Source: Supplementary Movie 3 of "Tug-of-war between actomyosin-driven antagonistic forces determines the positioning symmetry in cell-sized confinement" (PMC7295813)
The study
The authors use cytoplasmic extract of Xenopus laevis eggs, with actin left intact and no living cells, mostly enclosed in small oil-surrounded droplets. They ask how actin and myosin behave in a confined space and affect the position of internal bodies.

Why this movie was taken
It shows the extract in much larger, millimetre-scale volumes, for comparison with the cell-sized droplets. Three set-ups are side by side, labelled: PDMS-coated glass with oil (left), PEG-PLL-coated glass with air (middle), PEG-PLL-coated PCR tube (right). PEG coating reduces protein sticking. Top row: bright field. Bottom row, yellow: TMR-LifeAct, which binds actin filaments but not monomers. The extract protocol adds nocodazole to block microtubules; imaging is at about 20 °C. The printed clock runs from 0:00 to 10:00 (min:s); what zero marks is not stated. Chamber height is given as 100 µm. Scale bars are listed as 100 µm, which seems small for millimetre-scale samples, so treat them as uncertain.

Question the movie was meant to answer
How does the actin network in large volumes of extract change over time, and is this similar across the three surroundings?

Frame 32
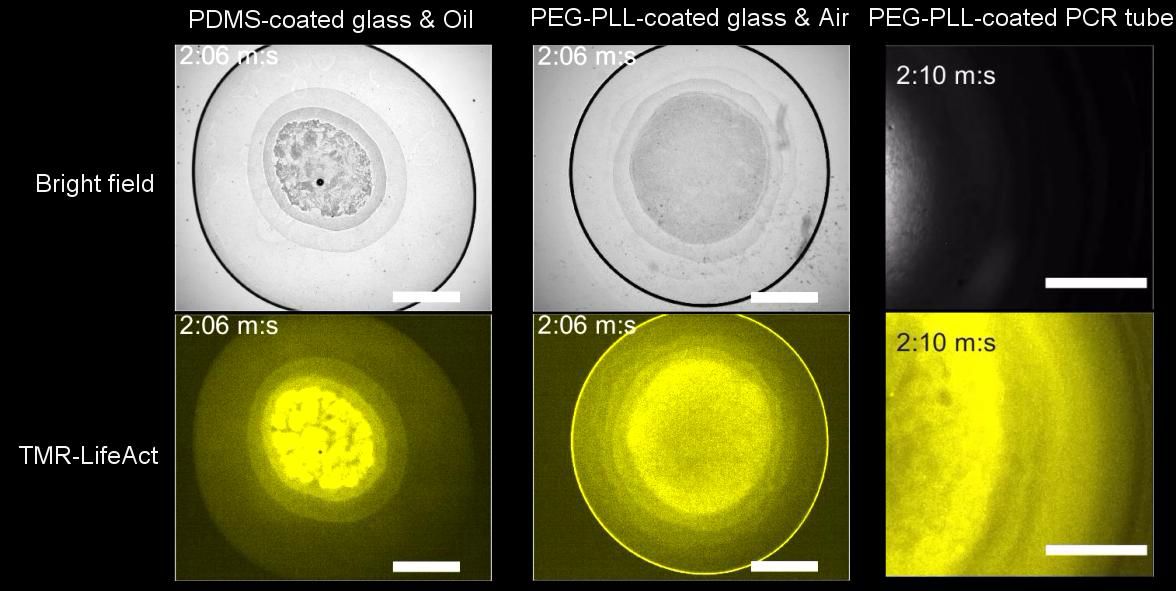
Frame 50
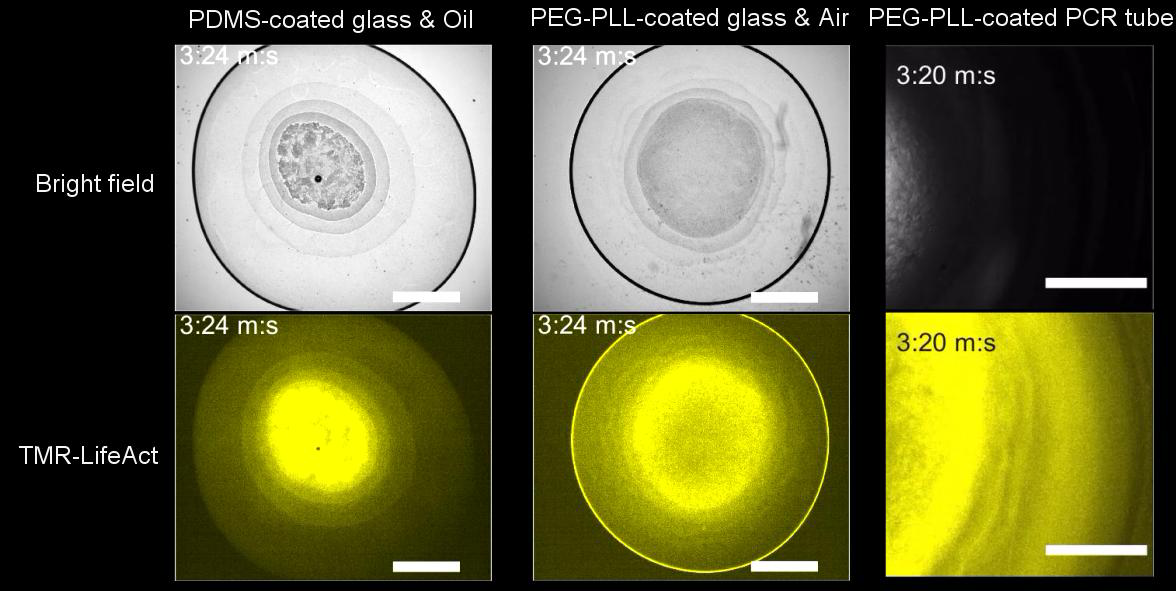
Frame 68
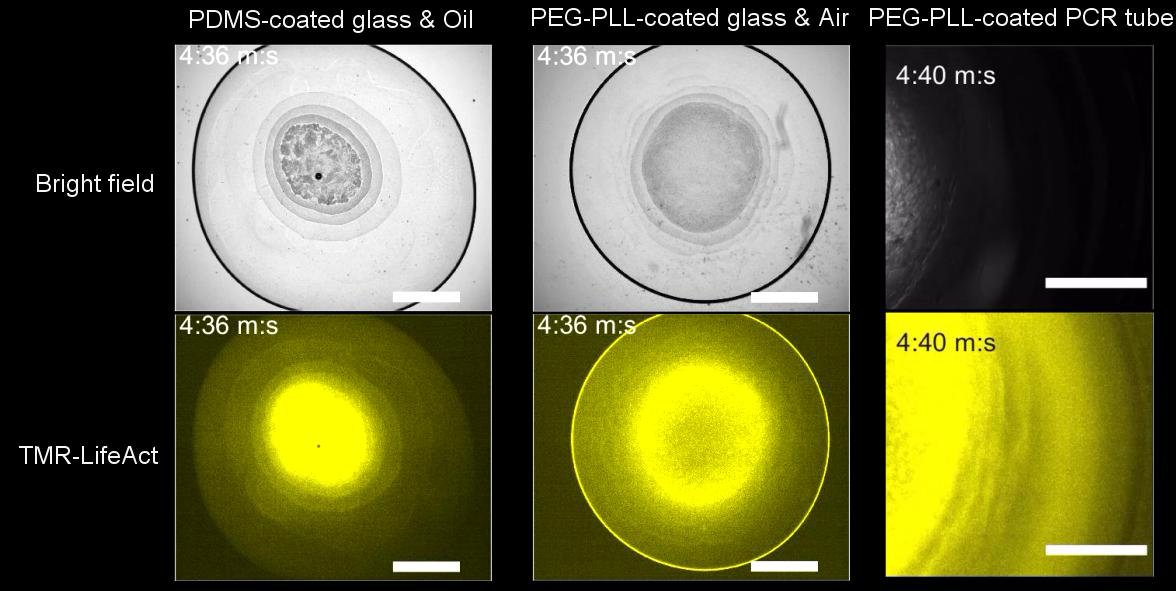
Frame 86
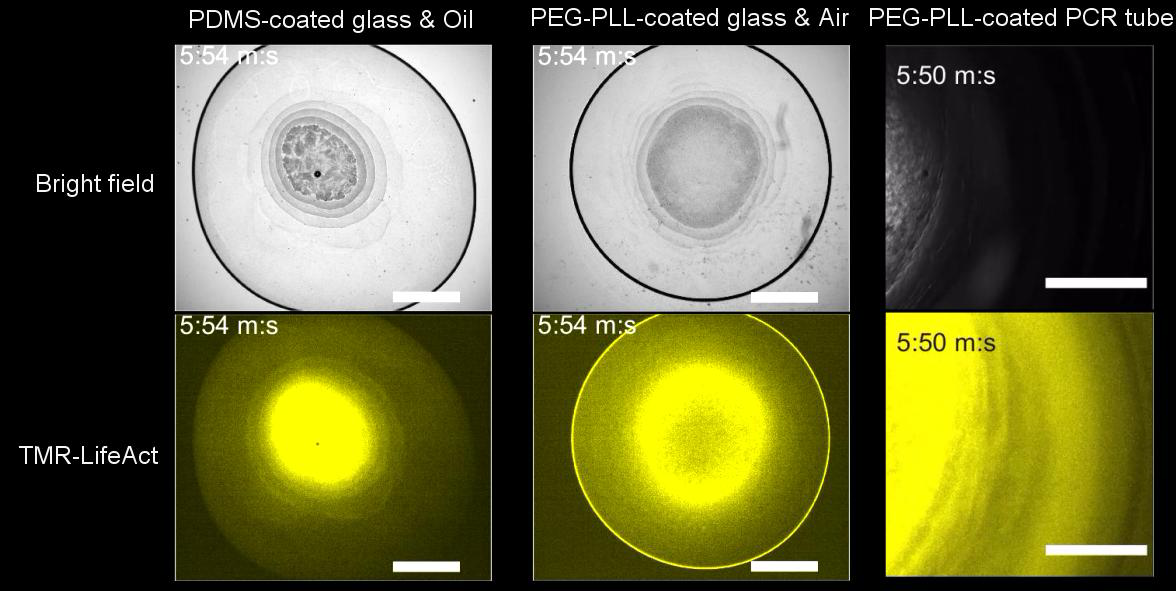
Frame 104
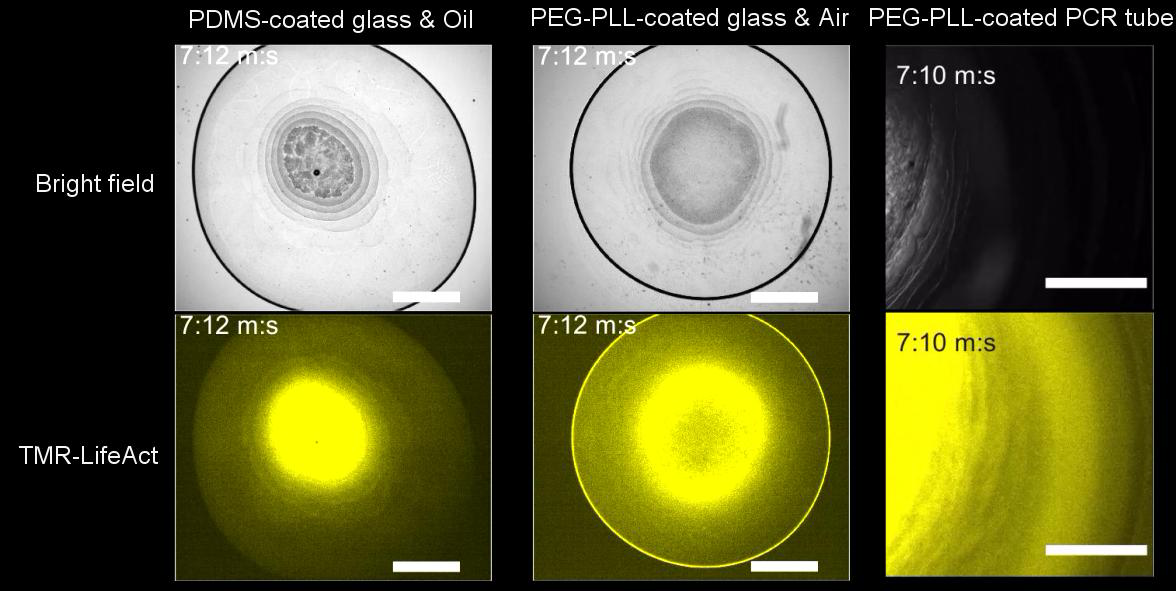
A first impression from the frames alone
Layer boundaries outlive the expected filament lifetime, like growth rings. Seen: boundaries made by successive networks stay separate and nested in bright field to the end, several for many minutes, and they tighten without visibly merging. Established: in smaller extract droplets actin turns over in about a minute. If turnover continues here, each layer's filaments should be replaced several times and its border blurred, yet the border persists. Inference: the borders may be held by trapped organelles or membranes, by lasting density steps that are rebuilt in place, or by dense gel in which turnover has nearly stopped. The last option would also explain why actin keeps accumulating in the core.

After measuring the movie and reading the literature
Layer borders sharpen while their actin edge fades
In two millimetre-sized samples of frog egg extract, contraction waves leave nested layers whose visible borders last and sharpen for minutes while the matching actin edges weaken, which suggests (but does not prove) that the borders are trapped organelles rather than long-lived actin.

Frog egg extract contracts in repeated waves, each adding a layer to a central mass. The first reader noticed that layer borders never seem to vanish and asked how, if actin filaments last about a minute. What is missing comes first: there is no membrane stain, photobleaching or late-added actin here, and only one oil and one air droplet could be measured.

The borders are real and lasting. On the two glass panels 100 of 113 (oil) and 88 of 100 (air) inward tracks reach the end of the movie, with median lives of 8.4 and 9.1 min. Tracks were selected for length, and merging inside the clumpy core cannot be judged. The borders sharpen as layers are squeezed to about a quarter or half their width, and optical density is kept or rises. The tube was only viewed.

The useful test compares two markers at one border. When a layer is young its LifeAct step sits on the bright-field border. As it ages the bright-field step rises in 82 of 82 oil and 73 of 74 air borders, while the LifeAct step there falls in 80 of 82 and 58 of 74. Averaged by distance from the border, the actin edge weakens from 3.3 to 1.8 in oil by 3-4.5 min and from 1.6 to 0.6 in air, with no clear peak later. Squeezing alone should have strengthened it. Blurring bright field by 2 px does not reproduce the fall.

So the durable border is probably trapped organelles or particles, with actin exchanging around them (about 75%). Movie 1 agrees: its lines are chains of granules, and 16 of 17 long tracks continue for 30-138 s inside the actin-bright zone. The paper's dye image shows organelles in that cluster.

Several results pull the other way. Total LifeAct per layer stays nearly constant (0.81x and 1.28x). With a 2 px search the fall is only 56 of 82 and 46 of 74. In oil the actin edge also moves outward about 2 px in all sectors, which I cannot explain. Haze and display scaling remain possible. Thinning slows about fivefold, which an ageing gel or packed organelles could both cause. Innermost layers are clipped, so arrested turnover there is untested, and continuing actin accumulation in the core cannot be read.

Supp. Fig. 2 shows the rings without comment. The nearest result I could read, a review of Field et al. 2011, describes waves piling sieved cytoplasm onto a condensate. What remains as possibly new is the parting of the two borders; the original 2011 paper was unavailable.

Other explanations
(1) Dense gel with arrested turnover (about 10%). For: thinning slows from about 0.46/min (24-28 px, n=9) to 0.09/min (4-8 px, n=101), and LifeAct per layer is near constant. Against: fading actin step beside a sharpening bright-field step. Not tested in the innermost layers, which are clipped. The reader's 'actin keeps accumulating in the core' is unreadable: clipped fraction of the oil panel is flat, 0.096-0.097, from 4:36.
(2) Actin steps rebuilt in place (about 7%). Against: the step fades. For: a weak edge is still present at 3-4.5 min.
(3) LifeAct fading is optical: haze from the bright core, wider blur than 2 px, or compressed display (about 5%). This would remove my evidence for decoupling but not the borders. Against: fresh LifeAct steps are resolved in the same optics; 2 px blur control. Not excluded.
(4) Lines are folds or overlapping domes of one gel (about 3%). Layer width at the end (5-8 px, about 85-130 um) is close to chamber height, and there is no section. Against: density steps in both oil and air.
(5) Fixed residue or duplicate frames: excluded on glass, as borders travel tens of pixels.

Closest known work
PMC8465277, opened, nearest: a review of Field et al. 2011, where periodic waves in bulk extract bring sieved cytoplasmic components to a growing condensate. Same: wave-by-wave accumulation. Left as possibly new: distinct strata that sharpen while their LifeAct edge fades. Field et al. 2011 could not be read (guessed id), so strata may already be described there.
PMC7173961, opened: steady actin network with about 1 min turnover, particulates swept into a lasting aggregate, density-independent contraction rate. Same: durable particles with recycled actin. Differs: small droplets, continuous flow, no layers.
PMC7759381, opened: organelles and F-actin co-move as a gel. Differs: asters.
PMC7295813, source.
Not opened: PMC13640693, PMC3734023.

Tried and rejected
My first report said LifeAct steps coincide with the borders until clipping; a check shows this holds only for young borders, and it is withdrawn. 'LifeAct edge vanishes' was also too strong: a check shows a weaker, outward-shifted edge in oil up to 4.5 min. A LifeAct/bright-field time lag is a poor cause of the shift, since it grows as borders slow down (inference). Movie 2 core shrinkage (radius 56 to about 13 px at one threshold, 67 to 45 at another, background 97 to 113) fits recycling but focus, bleaching or ageing are not excluded, so it is not used as main support. Fixed-position box: 0.69x and 0.74x, weak control. Movie 1 core-edge reset as proof of disassembly: dropped, saturation. Movie 8: not usable, lighting jumps and no matched control.

